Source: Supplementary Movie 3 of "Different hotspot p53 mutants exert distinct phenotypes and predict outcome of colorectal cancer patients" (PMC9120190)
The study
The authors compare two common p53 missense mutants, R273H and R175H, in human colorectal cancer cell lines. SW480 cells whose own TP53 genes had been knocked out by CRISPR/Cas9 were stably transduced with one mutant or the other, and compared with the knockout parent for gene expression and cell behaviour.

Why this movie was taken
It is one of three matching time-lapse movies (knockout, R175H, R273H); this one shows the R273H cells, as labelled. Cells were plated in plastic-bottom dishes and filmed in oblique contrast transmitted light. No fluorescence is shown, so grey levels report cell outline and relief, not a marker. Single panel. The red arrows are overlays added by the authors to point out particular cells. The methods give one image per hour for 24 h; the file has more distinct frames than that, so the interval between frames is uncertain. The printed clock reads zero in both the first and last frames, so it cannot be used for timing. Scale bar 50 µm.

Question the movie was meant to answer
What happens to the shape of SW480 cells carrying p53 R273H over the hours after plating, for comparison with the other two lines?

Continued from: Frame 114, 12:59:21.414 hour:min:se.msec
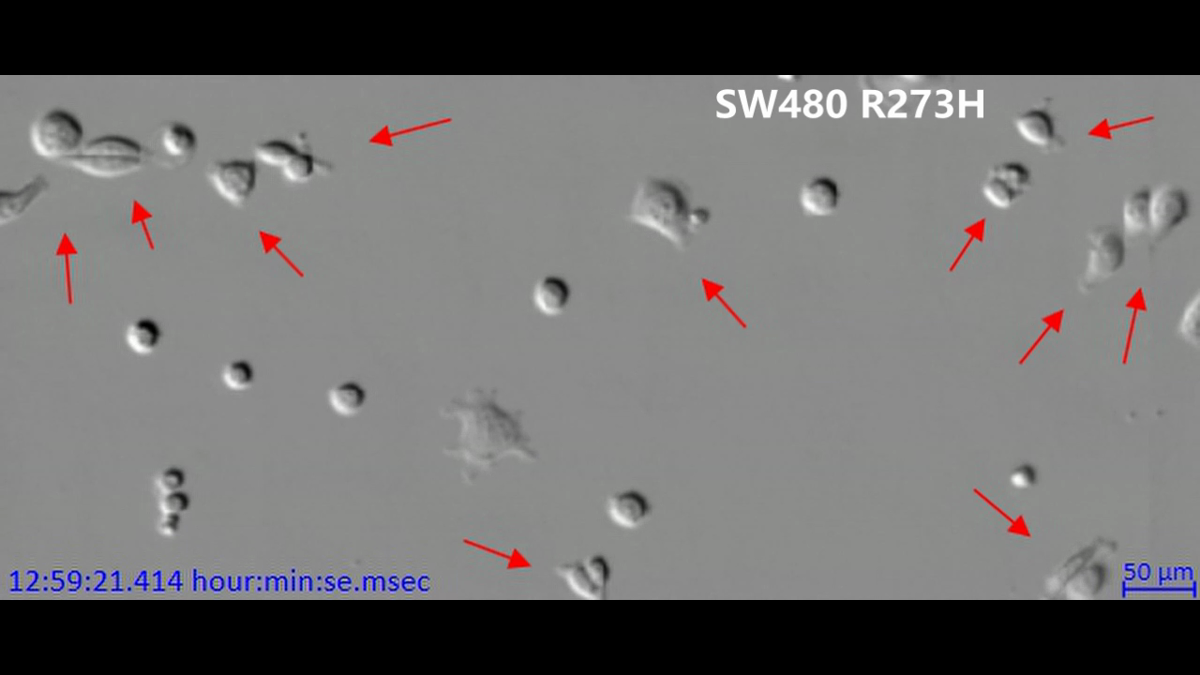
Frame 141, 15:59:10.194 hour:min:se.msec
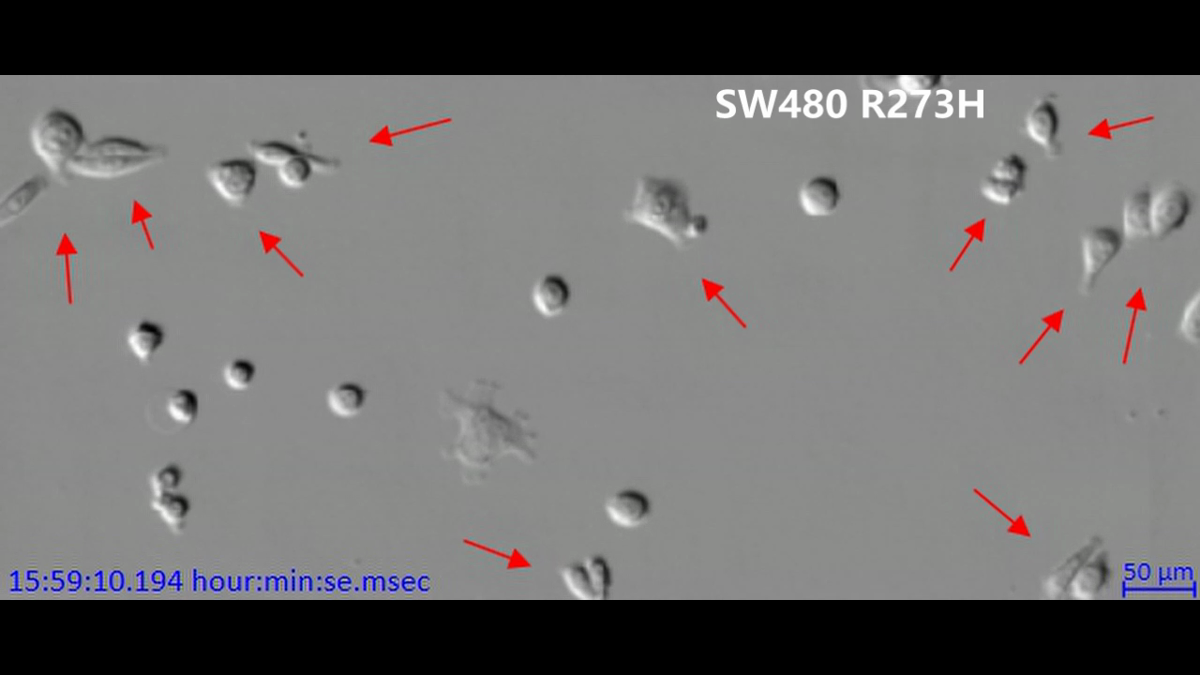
Polarisation in the footholding R273H cells now becomes sustained. The left-edge wedge straightens into a spindle by fourteen hours and keeps that form, while the cell below the upper-right pair settles into a teardrop with one tail, and the topmost cell there tapers similarly by sixteen. The large round neighbour of the seamed oval grows a tail from its base by fifteen hours. Probably microtubules and localised adhesion stabilise one process while contractility narrows the remaining cortex. The oval's tip lengthens, and the flattened upper-left daughter draws out a long, thin process beside its still-round sister.

The lobed daughters near the topmost cell rearrange their bulges but do not flatten, so blebbing as a brief prelude to re-spreading now looks less certain; cell stress is possible. One isolated sphere blebs at fourteen hours, rounds up, then gains a small basal point, perhaps a tentative attachment. The haloed cell keeps drifting, and most other spheres stay round. The central cell grows thinner still and lengthens its arms on all sides, with faint marks beyond their tips that may be retraction fibres or fine protrusions. It spreads without choosing an axis, so spreading does not necessarily lead to elongation.

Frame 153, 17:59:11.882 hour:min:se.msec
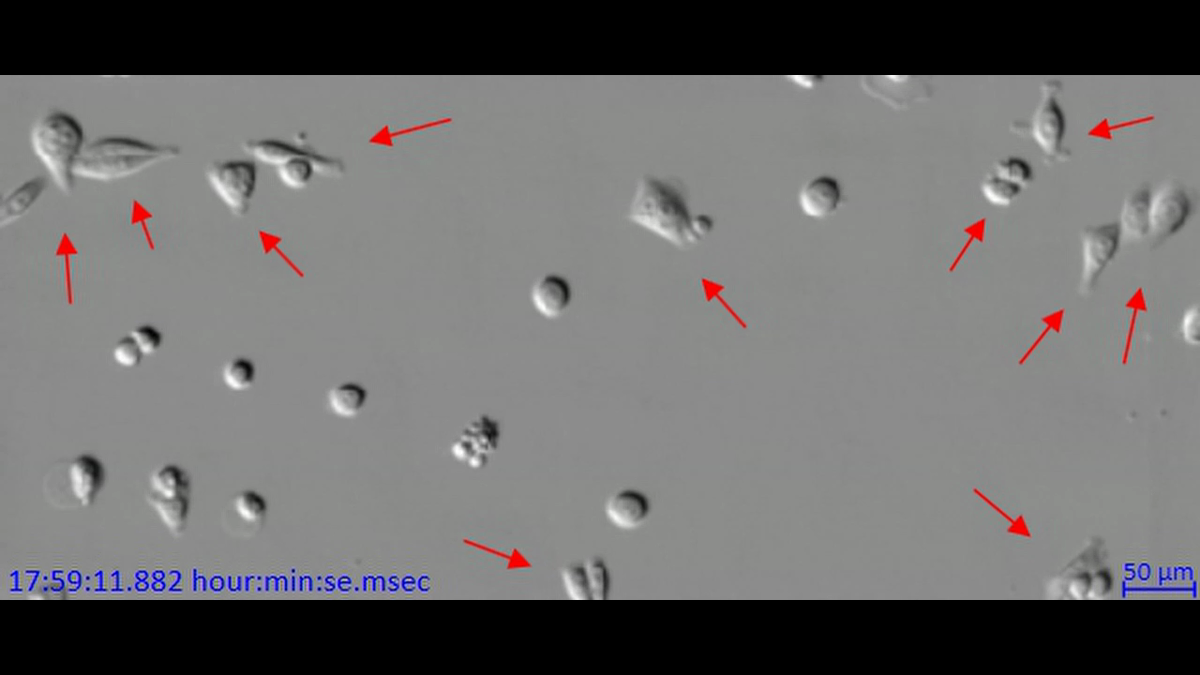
The R273H cells show opposite fates within two hours: further polarisation, division and probable death. The central flat cell, still spread at seventeen hours, is by eighteen a tight cluster of small beads. Such collapse and fragmentation fits apoptosis, in which caspases release adhesions and activate ROCK-driven blebbing; without a death marker, violent mitotic blebbing remains possible. Stable spreading therefore did not ensure survival.

The sphere with the basal point retracts it and rounds fully by seventeen hours, then becomes two equal touching spheres, so that point was not lasting attachment and a poorly spread cell can still divide. The lower-right rounded cell likewise becomes two smaller bodies, probably daughters.

Polarity builds elsewhere: the topmost upper-right cell grows an opposite process by seventeen hours and a side process by eighteen, the oval's neighbour lengthens its tail, and the triangular cell draws to a point. The upper central cell instead pulls in its spikes, becoming a smoother polygon. The lobed daughters remain clustered spheres, and the lower-left pair begins to taper.

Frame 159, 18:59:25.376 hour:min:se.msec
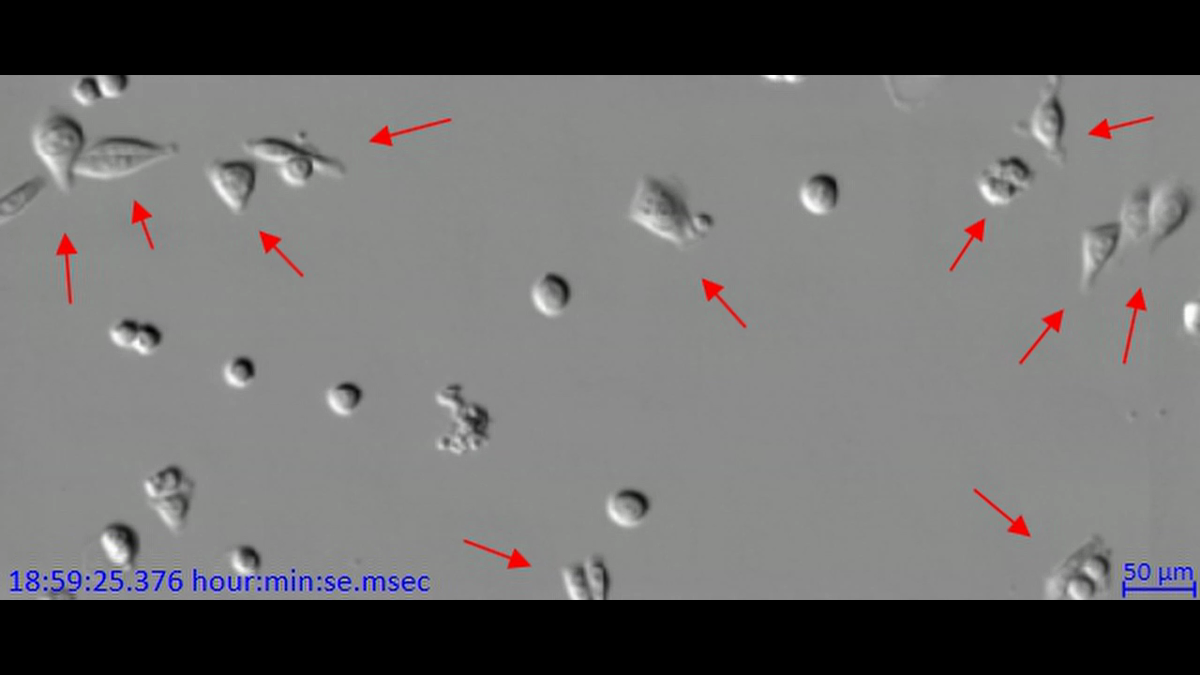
The beaded R273H cell in the centre is breaking apart, which makes apoptosis the stronger reading and mitotic blebbing unlikely. Its compact cluster loosens within the hour into a ragged chain of small bodies, with no pair of daughters emerging. Probably caspase-activated ROCK contractility and lost anchorage are dispersing it into apoptotic bodies.

The polarised cells mostly hold the shapes they had: the left-edge spindle, the tapered oval and its tailed neighbour, and the teardrop near the upper-right pair. This suggests that adhesion and cytoskeletal organisation are sustaining their elongation.

The lower-left pair flattens into a seamed kite with a tapered lower cell, repeating the paired re-spreading seen before. The newly divided isolated pair only pivots and presses together, so it is still weakly attached. The lobed cluster near the topmost cell buds into more bulges, making stress or early death more plausible. The haloed cells move together without spreading, and one loses its small point, consistent with floating rather than adhesion.

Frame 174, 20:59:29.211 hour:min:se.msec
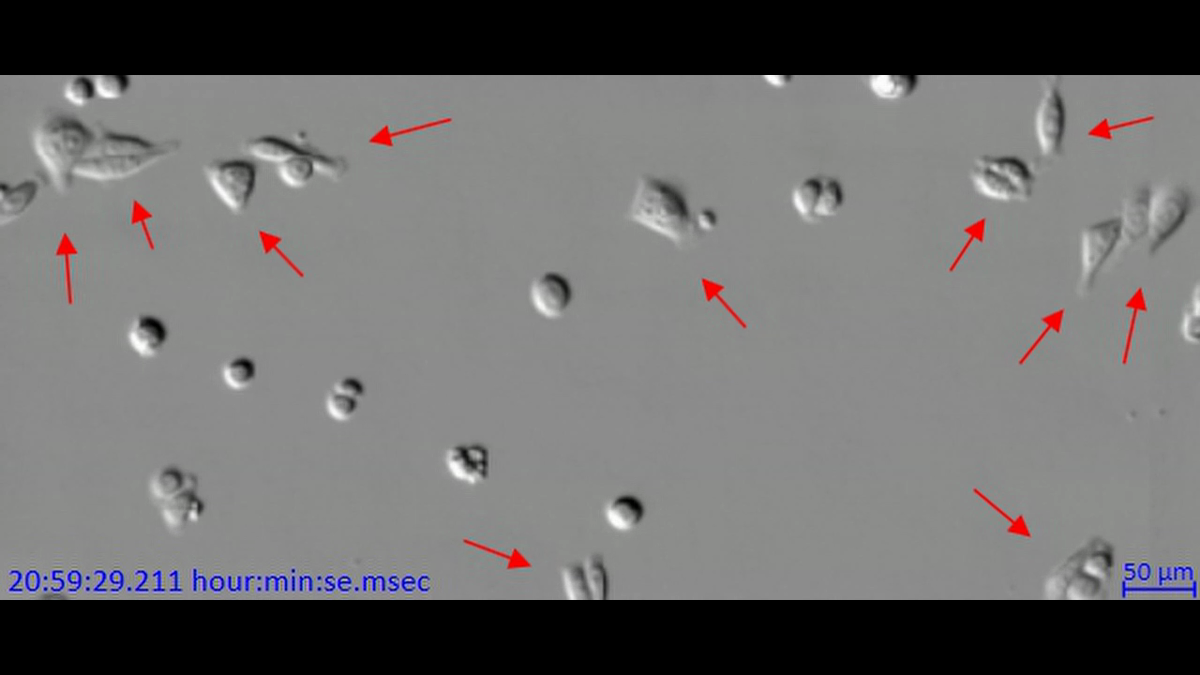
The R273H population keeps dividing while its anchored cells refine their shape. The round cell between the upper central polygon and the lobed cluster splits into two equal bodies by twenty hours, and they press together by twenty-one. Another isolated sphere becomes an unequal pair, through division or a floating cell landing on it. The isolated daughters draw into a lobed oval, then a single sphere, so either one overlies the other or cytokinesis failed; a nuclear label would be needed to tell.

The topmost cell absorbs its side process and becomes a slender bipolar spindle, probably consolidating protrusion along one axis. The left-edge spindle shortens and rounds by twenty-one hours, so even prolonged elongation is reversible.

The lobed cluster broadens into a thin-edged oval, so delayed re-spreading now looks likelier than the early death I suggested. The beaded cell instead gathers into a drifting clump, probably detached apoptotic remains still stuck together. The lower-left kite roughens and grows a knobbly lump, and the haloed cells leave, as unattached cells would.

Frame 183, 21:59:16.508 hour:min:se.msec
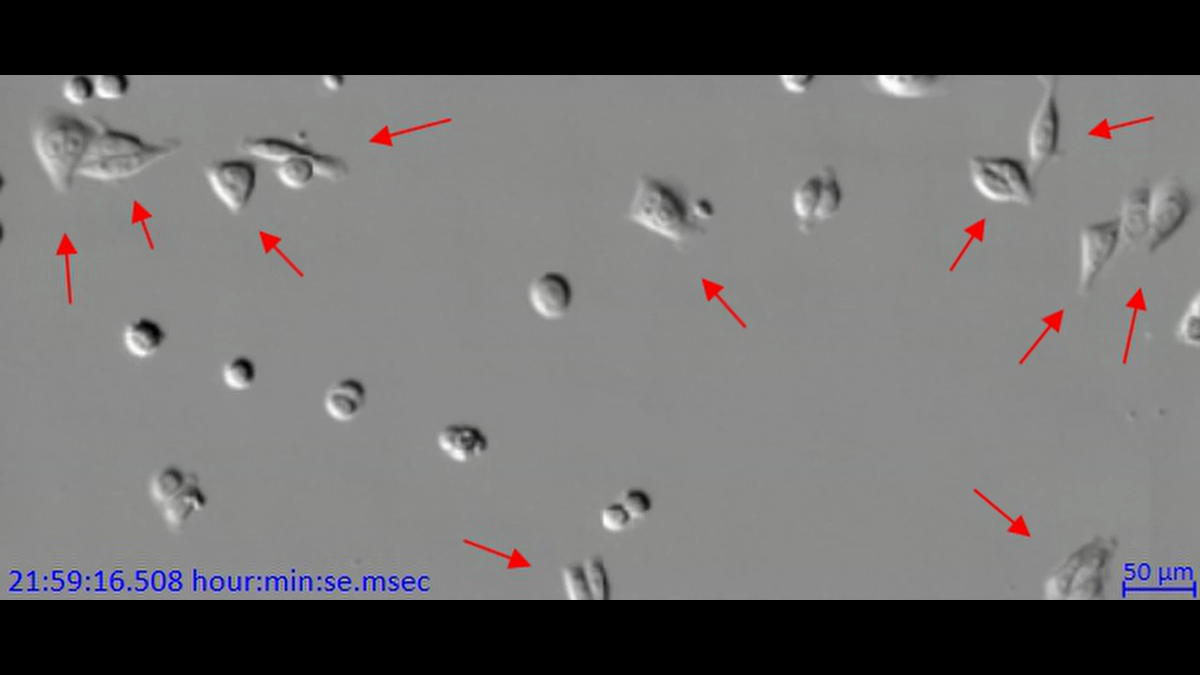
Delayed re-spreading now reaches R273H cells that looked stalled. The lobed cluster below the topmost cell flattens into an angular, seamed lens with pointed ends, which argues strongly against the early death I once suspected. The lower-right group loses its rounded bodies and becomes a low, broad, ridged form. The newly divided pair between the polygon and the lens pushes out a small basal point, probably a first adhesion as cortical tension relaxes. The topmost spindle keeps its long axis and extends its lower process to the lens, so the two cells may be touching. The tailed neighbour of the seamed oval flattens and widens further while keeping its tail.

The isolated sphere near the bottom daughters becomes two equal, smaller spheres after staying single and round for 21 hours, consistent with division without prior spreading. The earlier merged pair is a different cell and still shows one rounded outline, so overlap or failed cytokinesis remains open for it. The unequal pair draws into one oval crossed by a seam, as other daughters here do, which favours division over a chance landing. The left-edge cell leaves only rounded fragments in view, so its fate is unclear. The beaded remains drift without recovering, and most other elongated cells hold their shapes.

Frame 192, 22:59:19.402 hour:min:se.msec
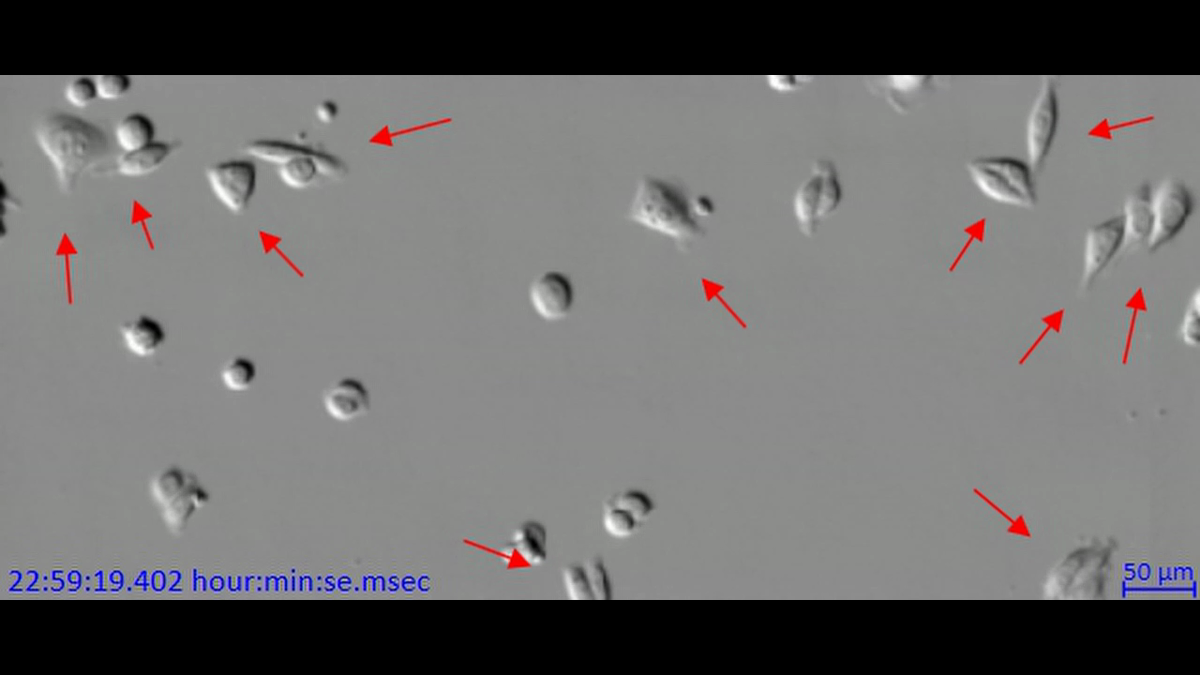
The two cells of the old R273H seamed oval now part ways: one pulls in to a steep sphere while its sister stays low as a narrow spindle, with a thin process toward the tailed neighbour. The oval's upper half disappears as the sphere appears, so rounding fits better than a floating cell landing there. Roughly 19 to 20 hours after their apparent birth, this is probably mitotic entry, though adhesion loss is possible. It also confirms that the seam divided two cells, and uncovers a sister that is itself elongated. The tailed neighbour is by contrast at its flattest, a broad sheet with its tail intact. In the upper-right pair, relief begins to return after hours of flatness, so cells there may be starting to contract too.

The newer pair between the polygon and the lens goes from two tall bodies to a seamed oval with tapered ends, supporting the first-adhesion reading. The lens lengthens and the topmost spindle remains bipolar, so elongation persists there.

A tapered process now shows at the left edge, suggesting some cell there remains attached. The beaded remains leave their place; a knobbly body near the bottom daughters may be them, adrift. Most isolated spheres still do not spread.

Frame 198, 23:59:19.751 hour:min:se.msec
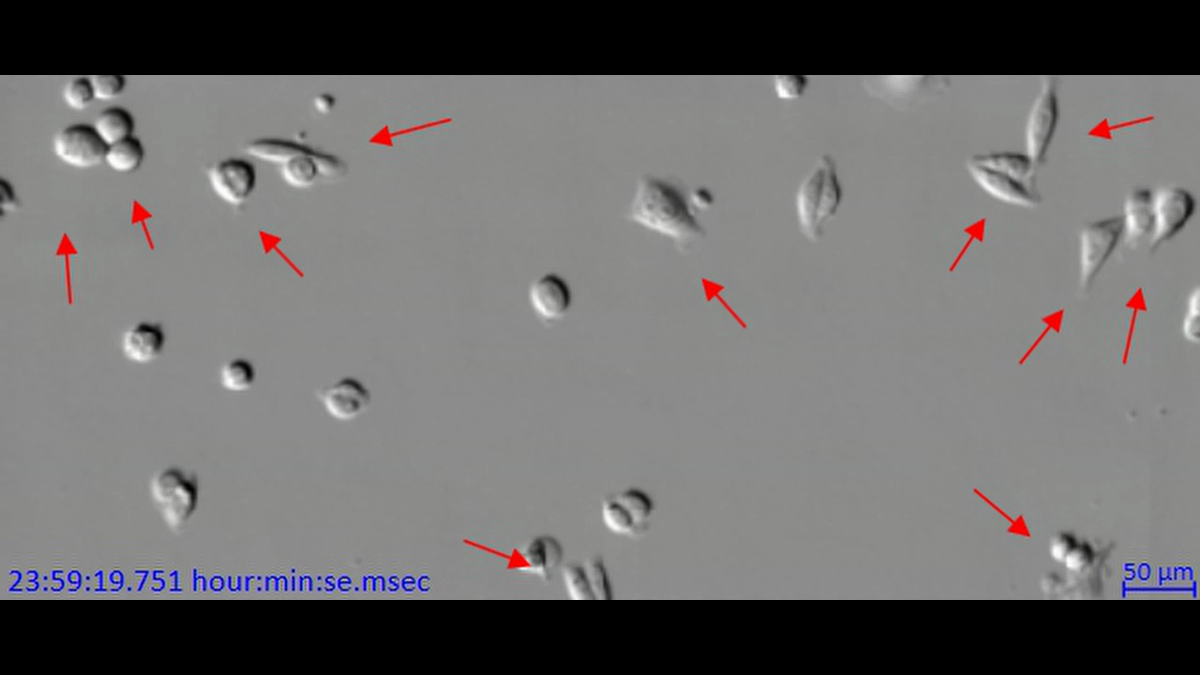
Several separate groups of R273H cells lose their spread shape within this hour. At the upper left, the tailed cell pulls in from a broad sheet to a steep ovoid, and where the narrow spindle lay there is now a second sphere beside its sister. The two spheres are not visibly smaller than the first, so the spindle rounding up fits better than division. The flattened upper-right pair also becomes steep and rounder, and the triangular cell and the lower-left kite thicken. Nearly synchronous mitotic entry of sisters is plausible, and contraction spreading between touching cells could explain the upper-left trio. But groups far apart contract together, so a wider cause, such as medium or imaging stress, is also possible. Hours of stable polarity therefore did not fix their shape.

The lower-right group shows compact, round bodies amid fine branched processes, probably retraction fibres left by rounding or dividing cells; blebbing before death is possible.

Elsewhere, daughters keep elongating: the lens opens into two narrow cells still joined near their tips, and the seamed oval becomes longer and more pointed. The topmost spindle and the upper-right teardrop persist, which argues against a uniform loss of adhesion, and most isolated spheres still do not spread.

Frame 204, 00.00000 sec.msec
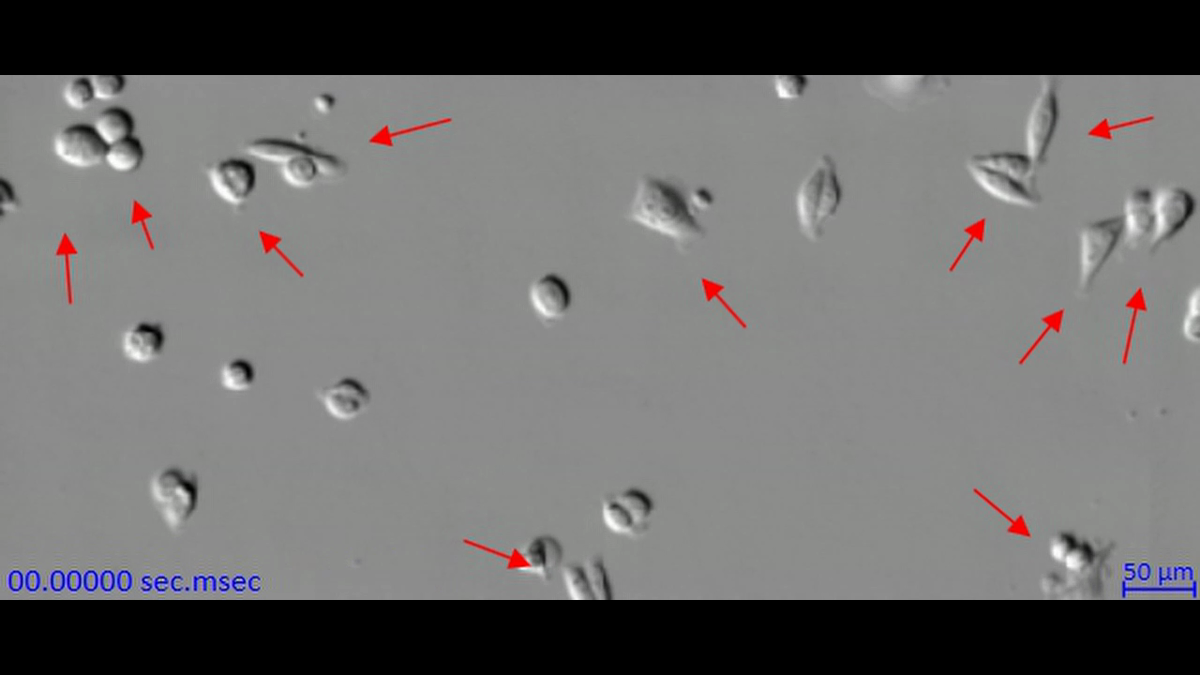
The R273H cells do not visibly change: the upper-left rounded trio, the side-by-side daughters that meet at their tips, the topmost spindle and the isolated spheres all keep their outlines. With the clock back at zero, this is the last image held, so it does not show that cell shape has stabilised or settle whether the rounded trio will divide.

The movie therefore ends on a mixed population. Cells with firm footholds, many of them recent daughters, become spindles, teardrops or polygons, while many isolated cells remain round, some even after dividing. Elongation can last for hours yet reverse, probably because polarity depends on continuing adhesion and cytoskeletal tension and is given up at rounding. Whether R273H promotes this elongation, through altered gene expression or otherwise, can be judged only against the knockout and R175H movies.

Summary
Freshly plated R273H cells begin as steep spheres, probably rounded by cortical actomyosin tension. Shape then depends on whether integrin contacts form and hold while actin pushes the edge outward. By 2–4 h a minority flatten into broad, many-cornered cells, notably the large central one, which more than doubles its area by 16 h. Divisions are apparent from about 4 h; several daughter pairs flatten against each other as seamed ovals, then taper. From 10–16 h, anchored cells polarise into wedges, teardrops and spindles, probably as protrusion becomes confined to one or two ends. This shape can last for hours: the topmost cell has processes at both ends by about 17 h and is a slender bipolar spindle from about 20 h to the end. It is also reversible: the left-edge spindle shortens by 21 h, and by 24 h three upper-left cells and the flattened upper-right pair have rounded. The flat central cell collapses into beads at 18 h and disperses by 19 h, probably by apoptosis. Many isolated cells stay round throughout, although some divide.

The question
Many R273H cells change from spheres to flattened and then elongated shapes, but the response is uneven and reversible. The opening frame shows almost only spheres; 4 h shows early, broad spreading; 13 h shows tapered cells and daughter pairs; 21 h and the final image show spindles and teardrops beside persistent spheres. The matching movies support more spreading in this line: the authors mark 11 cells or groups as spreading here, against 3 in the knockout and 2 in R175H. In a rough measure from these single fields, low-relief, flattened objects make up about 40% of the cell-covered area here at 4, 13 and 21 h, against at most about a tenth in the knockout and a fifth in R175H at sampled times. Spreading is not unique to R273H: the knockout field also ends with several spread or tapered cells, and R175H with a long spindle. In other work, SaOS-2 cells given R273H also looked more fibroblast-like and adhered better (PMC9406384). The field is small, cells enter and leave, contrast and starting cells may differ between fields, and arrows favour selected cells, so the effect needs replicate fields and unbiased counting. No mechanism is reported here.

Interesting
1. Elongation often follows division: the upper-left, bottom and upper-right daughter pairs re-spread with tapered ends. Mitotic exit may reset adhesion and polarity. I am fairly sure of the pattern, not the cause. Track lineages with a nuclear label, and compare shape in cells blocked before mitosis.

2. Some cells divide without ever spreading, one after 21 h as a sphere, and some daughters stay round. This could reflect weak anchorage dependence, or the poorly adherent "sphere" subpopulation of SW480, which coexists with spindle-like cells (PMC11379671). I am moderately sure; loose settling or overlap can mimic division. Combine a histone reporter with adhesion markers, and re-plate sorted round and spread cells.

3. Two sisters and their tailed neighbour round up at 23–24 h, about 19 to 20 h after the sisters' apparent birth, while the distant upper-right pair also contracts. Synchronous mitotic entry, contraction spreading through contacts, or a field-wide stress could explain it; persistent spindles nearby weaken the last. My confidence is low: few groups, with no division of the upper-left trio seen before the end. Film longer with a cell-cycle reporter, and disrupt cadherin contacts or ROCK.

